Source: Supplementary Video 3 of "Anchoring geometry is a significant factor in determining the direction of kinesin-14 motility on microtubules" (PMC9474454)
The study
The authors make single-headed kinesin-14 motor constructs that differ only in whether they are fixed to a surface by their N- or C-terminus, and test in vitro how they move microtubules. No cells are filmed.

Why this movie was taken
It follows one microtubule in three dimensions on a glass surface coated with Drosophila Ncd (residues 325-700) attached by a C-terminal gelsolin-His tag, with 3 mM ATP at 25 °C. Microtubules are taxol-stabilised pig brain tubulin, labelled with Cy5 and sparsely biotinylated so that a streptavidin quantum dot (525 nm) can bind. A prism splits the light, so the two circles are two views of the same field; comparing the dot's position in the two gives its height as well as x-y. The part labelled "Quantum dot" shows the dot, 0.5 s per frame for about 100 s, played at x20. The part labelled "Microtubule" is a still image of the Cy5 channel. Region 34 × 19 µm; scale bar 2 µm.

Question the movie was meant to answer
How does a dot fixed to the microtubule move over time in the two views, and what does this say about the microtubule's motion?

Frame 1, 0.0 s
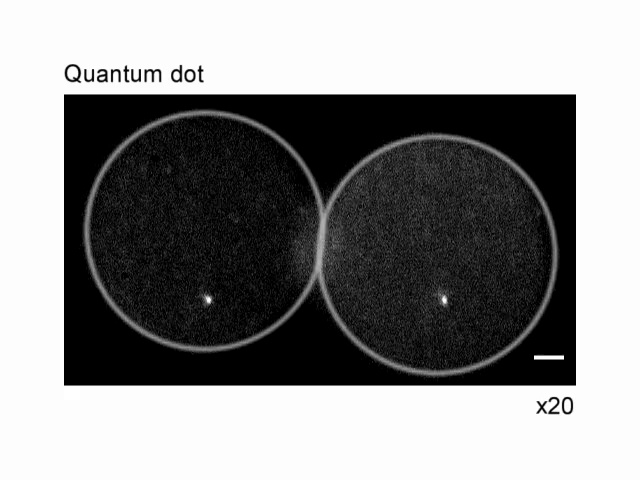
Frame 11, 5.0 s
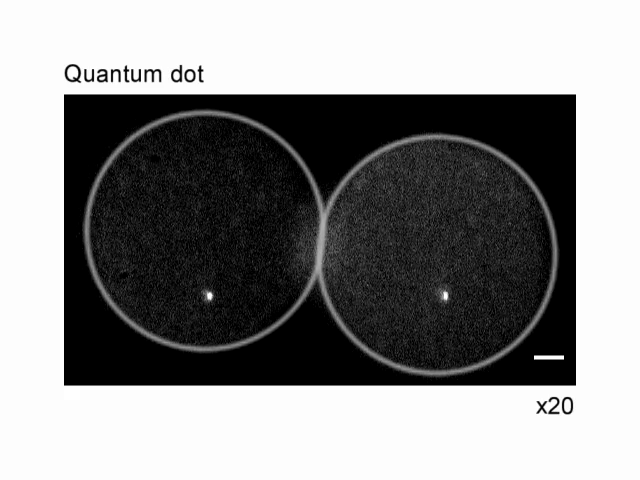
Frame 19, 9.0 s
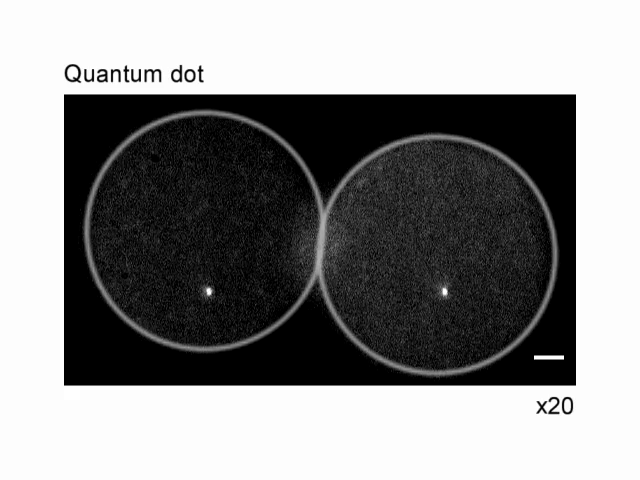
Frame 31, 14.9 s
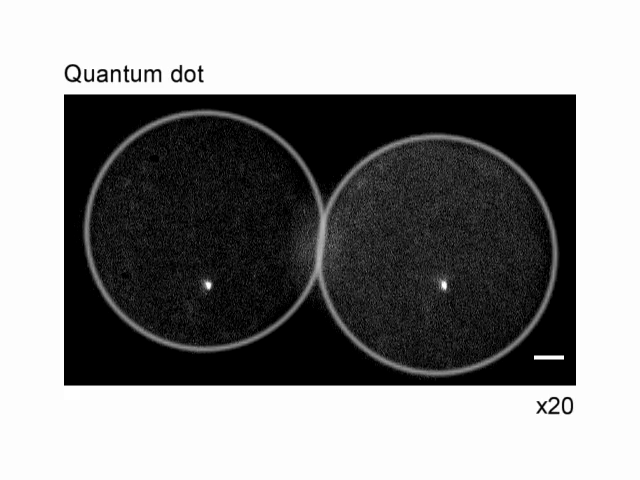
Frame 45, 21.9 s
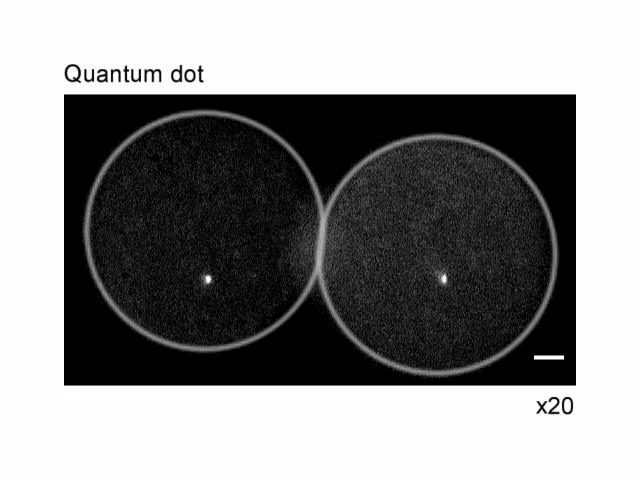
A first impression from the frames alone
Single Ncd heads held by the C-terminus, with the neck free, roll the microtubule with a very tight pitch (about 0.33 µm per turn). The dot travels about 5.9 µm one way. By the measurements in my notes it swings about 55-60 nm sideways while the spacing of the two views follows about a quarter turn later, always in the same order, for about 17 turns. The tubulin lattice's supertwist is absent or several µm long, and full-length Ncd is reported at 0.5-2 µm per turn, so neither predicts this pitch. The neck's far end is not fixed to glass, so its lever swing cannot pull the surface directly. The torque must leave through the head and its C-terminal side. If the stroke along the axis changes direction with the anchor, it becomes a real question whether the sideways part also reverses or stays a fixed property of the head.

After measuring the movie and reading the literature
Reversed single motors roll microtubules tightly: already published
In this one filmed microtubule, pushed by single Ncd motor heads held by their C-terminal end, the filament rolls about 17 times at roughly one turn per 0.33 micrometres, which is the result the paper itself reports, with the same number.

What is untested comes first. This movie cannot show why the pitch is tight, how torque leaves the motor, or the handedness. That would need a monomer held by its N-terminus in the same assay, at matched density, with calibrated height; neither the files nor the figures I viewed contain it.

What is seen is simple. The quantum dot marks one point on the wall of a gliding microtubule. Sliding alone would draw a line; rolling makes the dot swing sideways and change height a quarter turn apart. I tracked the dot in both views. It travelled 5.94 µm at 61 nm/s and swung about 59 nm sideways every 5.6 s, for about 17 turns, at 332 ± 43 nm per turn. The spacing of the views followed the swing by 78°, at 17 of 17 peaks and 16 of 17 troughs; the exception lies at the end of the run. 

The dot is saturated in nearly every frame, so I repeated the analysis with a centroid, each view alone and five detrending widths: phase stayed at 70-85° and pitch near 338 nm. A synthetic straight-moving dot on the real background showed no such rhythm; a synthetic helix was recovered. Turns are uneven, with single pitches of 267-472 nm. The first reader's numbers are right for this one microtubule. The other two movies have no height signal.

The paper reports exactly this. Fig. 4 and Supplementary Fig. 6 give a left-handed corkscrew of 0.30 µm for one microtubule and 0.33 ± 0.04 µm for 34; two other C-held kinesin-14s give 0.28 and 0.23 µm. It also raises the reader's question and answers it by inference: the sideways push keeps its direction relative to the head while the lengthwise direction flips. Nothing is left as new.

The mechanism is only partly supported. Supertwist (6-8 µm for 14 protofilaments) is too long to explain the pitch. But tail-held, double-headed Ncd at 0.5-2 µm differs in head number, held end and density, and density alone shortens Ncd pitch. A kinesin-6 monomer rolls beads at 2.1 µm, so a single head does not guarantee tight rolling. Within this run, slow changes of speed and rotation barely correlate (r = 0.14), which gives no support to tight coupling.

Verdict: a real, central result of the source paper with matching numbers. Novelty nil, interest low.

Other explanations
1) Tracking, saturation or detrending artefact: against, null dot and four alternative analyses; 1%. 2) Side-to-side wobble without rotation: against, height follows by a near-quarter cycle in one order; 2%. 3) Motors following protofilament supertwist: against, 14-protofilament supertwist is 6-8 µm (PMC7876049) and pitch here is 0.33 µm; 1%. Protofilament number was not measured. 4) Tight pitch set by motor density, monomer state or linker, not by which end is held: for, Ncd pitch shortens as density rises (0.5-2 µm, PMC7244531), and 1 µM motor was applied (Supp. Fig. 7 legend); against, only weakly, three C-held motors give 0.23-0.33 µm, all with the same linker. Not excluded, 40-50%. 5) Gliding speed changes with rotation angle: not found (1.7 nm/s against a null median of 1.8).

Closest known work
Nearest: PMC9474454 (source, opened): same motor, assay, movie, pitch and argument, plus handedness and n = 34. Nothing is left as new. PMC7244531 (opened in passages): full Ncd, tail-held, right-handed; pitch 0.5-2 µm on 2D surfaces, falling with motor density; differs in anchor, head number, direction and handedness. PMC7876049 (opened in passages): kinesin-6, same tPOT method, left-handed bead helices, dimer 0.8 µm and monomer 2.1 µm; differs in motor and geometry, and shows that a monomer need not have a tight pitch. PMC4569553 (opened in passages): rotation on kinesin-1, kinesin-8 and dynein by another method. The kinesin-1 and -5 monomer papers with similar pitch are cited by the source; not opened.

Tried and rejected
Speed change locked to rotation angle: at null level. Slow changes of gliding speed against rotation rate: r = 0.14, so this movie gives no support for tight within-run coupling of the two, although the paper argues for tight linkage from pitch similarity between motors. Slowing near 32-37 s: gliding falls to about 42 nm/s and, somewhat later, rotation to about 0.10 turns/s; one event only, and one published trace shows a similar slowing. Pitch drift: 30 s windows 272-368 nm, no clear lasting trend. Brightness as height: strongest period 7.9 s, not the rotation period. Horizontal view offset also varies at 5.68 s, as expected if the prism shift is not exactly vertical; not pursued.

